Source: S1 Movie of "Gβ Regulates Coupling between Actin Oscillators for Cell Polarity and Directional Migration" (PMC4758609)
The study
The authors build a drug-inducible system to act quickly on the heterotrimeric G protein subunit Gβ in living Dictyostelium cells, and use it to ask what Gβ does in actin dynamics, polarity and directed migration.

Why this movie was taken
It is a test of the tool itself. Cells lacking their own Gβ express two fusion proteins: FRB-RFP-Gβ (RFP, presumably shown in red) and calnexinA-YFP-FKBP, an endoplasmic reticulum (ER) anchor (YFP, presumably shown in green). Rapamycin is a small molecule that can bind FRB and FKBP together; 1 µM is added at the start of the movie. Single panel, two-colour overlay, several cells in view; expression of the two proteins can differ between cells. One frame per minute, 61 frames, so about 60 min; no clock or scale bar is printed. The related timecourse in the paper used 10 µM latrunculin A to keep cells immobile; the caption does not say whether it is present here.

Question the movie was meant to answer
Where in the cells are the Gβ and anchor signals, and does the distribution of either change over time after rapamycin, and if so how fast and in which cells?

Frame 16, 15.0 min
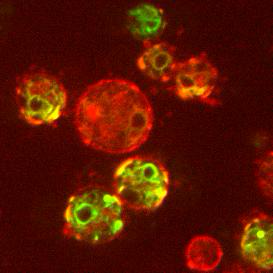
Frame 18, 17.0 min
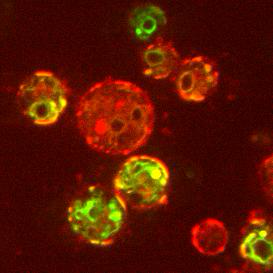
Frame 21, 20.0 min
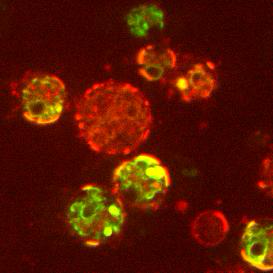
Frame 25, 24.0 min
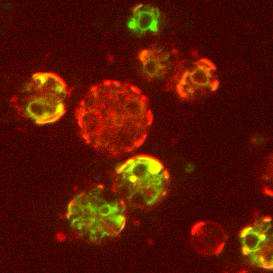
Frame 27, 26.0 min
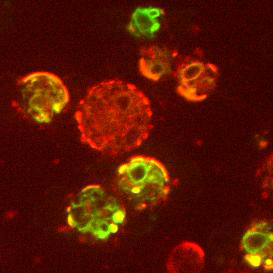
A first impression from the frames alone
The ER anchor corrals Gβ in long ER-plasma membrane plates instead of clearing it from the cell edge. Frames: the even Gβ rim becomes shared Gβ/anchor patches, then crescents. The membrane between them empties, and most Gβ still lies at the edge at 60 min. Knowledge: Gβ is bound to lipid-tailed Gγ, and bivalent linkers can tether ER to plasma membrane. Inference: the tool builds artificial contact sites that concentrate Gβ on the membrane it was meant to leave. The phenotype could therefore reflect patchy crowding, or ER glued to the cortex, as well as loss of Gβ. One optical section cannot separate bridging from full transfer to cortical ER.

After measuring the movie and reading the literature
Trapped Gβ gathers into shared edge patches
After rapamycin, in all seven Gβ-rich cells measured, the even Gβ rim breaks into arcs that match the ER anchor, with emptier gaps between them and a modest loss from the edge overall, a pattern the authors already show in still figures and largely control for.

The tool studied here is meant to pull Gβ off the plasma membrane onto the ER. The first reader saw Gβ and the ER anchor forming shared plates at the cell edge instead. Two limits come first. No membrane marker or electron microscopy exists here, so bridging cannot be tested. And the claim that most Gβ stays at the edge came out against it: with a tight outline, Gβ per unit edge area falls in 7 of 7 Gβ-rich cells, by a median 13-34% depending on band width. A looser outline had shown little net change, so the size of the loss is uncertain.

The shared patches are real. In 7 of 7 Gβ-rich cells the even Gβ rim turns patchy (variation 0.08-0.18 to 0.37-0.59), starting at frames 12-17 in 6 of 7. Agreement with the anchor around the rim rises from about zero to 0.8-0.9, above a shifted-angle null. The dim parts of the rim drop below interior brightness in 7 of 7. Anchor density rises in the outer 6-8 px in 7 of 7, though not significantly in the outermost 3 px. Gβ also appears on perinuclear ER. The small cell that looks anchor-free forms a crescent too; trace anchor is suggested, but its green rises only 1.5-fold at matched red brightness. The Gβ-poor cell, on a very dim signal, also drifts towards patchiness, so it is not a clean negative.

One motile cell in S3 Movie also becomes patchy, but without an anchor channel, and its late gaps stay brighter than the interior. S2 Movie cannot test it.

The likeliest explanation, about 65%, is that rapamycin links membrane-bound Gβ to nearby ER and gathers both into contact patches, while part of the Gβ moves inward. Full transfer to ER lying just under the membrane remains at about 30%.

The paper largely has this. Fig 1C and Fig 3A show the arcs. S3 Fig names Gβ clusters at the cortex and asks whether forcing ER to the membrane causes actin oscillations: it does not (0 vs 0%; 19 vs 14%). Anchoring Gβ in wild-type cells adds nothing (28 vs 28%), and signalling is blocked. What it does not plot is loss from the edge; Fig 4 and S7 Fig treat colour correlation as 'amount depleted'.

Dimerisers that make or exaggerate ER-membrane contacts are known in other cells (PMC6533734, PMC13523554, PMC6547045). What remains is a practical caution about ER anchors for membrane-tethered proteins, from seven cells in one movie.

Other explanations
(a) Full transfer of Gβ to ER that then lies under the cortex, off the plasma membrane: about 30%. For: Gβ edge density falls in 7 of 7; paper cites 5 s exchange; signalling is blocked. Against: anchor was scarce at the rim before and collects there only as patches form. A gap of tens of nm cannot be resolved. (b) Protein aggregation without ER: under 5%; round yellow bodies occur, but arcs match the anchor angle by angle. (c) Bleed-through, clipping or focus as the whole cause: under 2% for anchor-rich cells; for the small cell's faint green it is not excluded (matched-brightness rise only 1.5-fold). (d) Rounding or latrunculin enlarging and stabilising arcs: plausible modifier, about 50%; not the sole cause, as one motile cell in S3 Movie also becomes patchy.

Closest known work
Nearest: PMC4758609 (source, opened): same arcs and an ER-to-membrane tethering control; left as new is only the measured partial edge loss. PMC6533734 (opened, passages): rapamycin recruits Orai1 to MAPPER-FRB ER-membrane contacts and 'exaggerates' them; HeLa, a channel. PMC13523554 (opened, passages): designed FRB/FKBP, plant-hormone and light links between a Lyn membrane anchor and an ER anchor form contact patches; human cells, intended. PMC6547045 (opened, passages): paired fluorophore halves accidentally tether ER to plasma membrane and make patterns patchy; plants. The earlier rapamycin linker work cited in PMC13523554 was not found or read. No search hit showed Gβ bridged this way elsewhere.

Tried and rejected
Rejected 'most Gβ at the edge' and my own 'edge share unchanged' (falls in 7 of 7 with a tighter outline). Downgraded 'trace anchor in the small cell' (matched-brightness green 13.5 to 19.7 only). Withdrew the Gβ-poor cell as a clean negative. Raised background in frames 36-37 is irrelevant. Chance overlap rejected by the shifted-angle null. Automatic tracking of the S3 cell failed, replaced by hand-seeded frames. The red-green ridge offset is below resolution and not used as a gap measure.

